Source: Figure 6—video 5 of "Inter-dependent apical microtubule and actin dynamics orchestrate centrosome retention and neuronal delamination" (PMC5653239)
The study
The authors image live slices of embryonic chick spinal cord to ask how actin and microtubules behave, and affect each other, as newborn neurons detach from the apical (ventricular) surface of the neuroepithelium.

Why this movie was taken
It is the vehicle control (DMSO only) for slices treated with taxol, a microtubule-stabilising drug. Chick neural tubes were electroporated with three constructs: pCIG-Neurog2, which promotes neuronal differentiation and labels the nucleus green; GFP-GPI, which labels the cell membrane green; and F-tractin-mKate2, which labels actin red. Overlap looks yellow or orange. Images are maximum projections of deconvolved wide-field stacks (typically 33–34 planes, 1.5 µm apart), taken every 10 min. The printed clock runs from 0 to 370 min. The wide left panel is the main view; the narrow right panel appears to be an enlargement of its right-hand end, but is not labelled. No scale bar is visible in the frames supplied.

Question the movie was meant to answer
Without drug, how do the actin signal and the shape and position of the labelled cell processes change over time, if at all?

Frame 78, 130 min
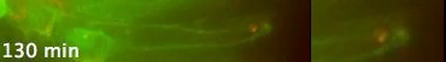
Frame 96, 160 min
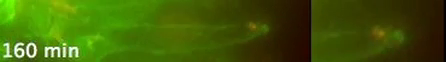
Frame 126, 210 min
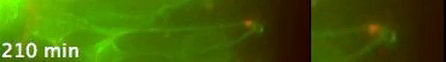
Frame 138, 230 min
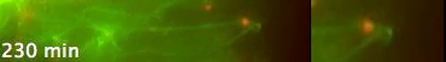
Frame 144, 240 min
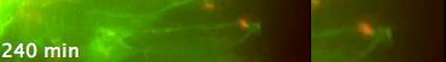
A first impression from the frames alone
Endfoot F-tractin builds for over two hours, then falls before the process visibly leaves. Seen: the focus brightens from 90 min, is strongest near 240 min, declines from about 250-260 min as the space to the farther endfoot widens, and is mostly gone by 320 min. The visible process end moves back clearly only by 340 min. Known: actomyosin constriction drives apical abscission in this tissue. Inference: peak actin and separation are offset by about an hour, so accumulation may be a loading phase, with junction loss or actin disassembly as the trigger. Focus may contribute, because a neighbouring spot also brightens during part of the rise.

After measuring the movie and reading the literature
Actin builds, then fades before neuron tip withdraws
In one newborn nerve cell of the chick spinal cord, actin piles up at the inner tip for over two hours and mostly fades before the tip visibly withdraws; the paper already plots the build-up and loss, and only the timing against withdrawal is left open.

Scission was not seen, and no marker for junctions, myosin or scission is present, so whether actin loss precedes the cut is untested. What can be measured is actin against visible withdrawal.

A newborn spinal-cord neuron leaves the inner surface by pinching off its apical tip. In this one cell, red actin signal rises about fourfold from a trough at 60-80 min to a peak at 240, falls irregularly to roughly half by 280-310, and is below the trough level at 320. Noise is small beside this. The last step is specific: from 310 to 320 red falls 62% while membrane green at the same spot falls 7%, and the spot is no longer blurred. The earlier decline is less secure. The spot is blurred at 280-300, two time points are dim across the field, and green falls 58% between 240 and 320. The neighbour also brightened during part of the rise.

The timing claim needs repair. The reader used the gap to a second endfoot, but that endfoot belongs to another process and the gap was nearly as wide early on. A better landmark is a small particle resolved from 300 min. The process tip moves clearly away from it between 330 and 340, 10-20 min after the last large actin drop and 90-100 min after the peak. In Figure 6 video 1, 64% of the red is lost between 730 and 760 before the tip moves at 770. That makes 2 of 2 cells, but in the second the microtubule signal falls in parallel and the final step coincides with movement. The taxol movie shows no sustained rise and loss (rough tracking).

The paper already has the main result. Figure 6C' is this cell, flipped; Figure 6C'' plots rise, peak at abscission and loss for 12 cells. It marks abscission here at 4h00-4h30, so peak and abscission coincide. Two details sit awkwardly: at 270 min the spot holds 78% of its peak, while the mean curve is below baseline at +30; and Figure 6A shows actin faint at 12h50, before the process is withdrawn at 13h10, although the text puts depletion after final abscission.

Either actin clearance precedes the cut, as in cytokinesis, or the cut process waits before recoiling. Ten-minute projections of two cells cannot decide. 'Loading phase' and 'junction loss as trigger' remain conjecture. The finding is real but mainly published.

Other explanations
These concern order within the main explanation or its reality, so they do not sum to one with it.
1. Actin is cleared before membrane scission (about 25%). For: 82% of peak red gone by 320 with the tip still beside the particle; red loss before movement in 2 of 2 cells. Against: a cut process may stay in place before recoiling; in Fig 6 video 1 the last step coincides with movement and green falls too.
2. Scission at 240-270, delayed recoil (about 50%). For: the paper's marking of this cell. Against: at 270 red is still 78% of peak and about three times the trough, while the printed mean is about 0.8 at +30 (normalised differently, so a rough comparison); a separate particle is resolved only from 300.
3. Focus or axial movement makes the whole curve (about 10%). For: blur at 280-300, green also down 58% from 240 to 320, neighbour rising too. Against: projections of about 50 micrometres, neighbour stays bright, and at 310-320 the spot is compact while red alone drops.
4. Bleaching or display scaling (<5%): medians 66-73 from 100 to 280 min and a persistent neighbour.
5. Junction loss as trigger: cannot be tested here.

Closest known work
Nearest: PMC5653239 (opened; source). Same cell, same rise and fall, averaged over 12 cells. Left as new: only the 10-min timing of actin loss against visible withdrawal, in 2 cells.
PMC4066580 (Das and Storey 2014): tried, not in the open collection; the source says it already reported these actin dynamics, so it could hold the timing.
PMC7892903 (opened, passages; review): ring constriction leaves the apical tip behind; no timing of actin loss in passages read.
PMC7252506 (opened, passages): the process retracts after abscission and the cilium is rebuilt; no actin timing in passages read.
PMC5331220 (opened, passages): in cytokinesis MICAL1 clears F-actin at the abscission site, needed for ESCRT-III recruitment. Same ordering idea, different system.
PMC10908825 (opened, passages): HeLa Arp2/3 and cofilin actin pool, maximal about 5 min before the microtubule cut, vanishes at the cut. Analogous, faster.
PMC5945229 (not opened; abstract only): delaminating neurons shrink the apical surface before withdrawal.

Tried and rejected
Endfoot spacing as a clock for separation: rejected; another process's endfoot, and similar spacing early on. Bleaching, saturation and repeated frames: rejected. Defocus as sole cause: rejected for 310-320, not for the smaller 240-300 changes. Steady decline from 240: not supported, 280-310 is irregular. Actin shed with the particle: little red there (127-473 in a 4-px aperture; 13625 at the peak in an 8-px aperture), though particle red was higher at 320 (462) than at 300 (127). Taxol cell: tracking slipped, used only for absence of a sustained rise. Literature searches found no report of actin timing against withdrawal in this tissue.

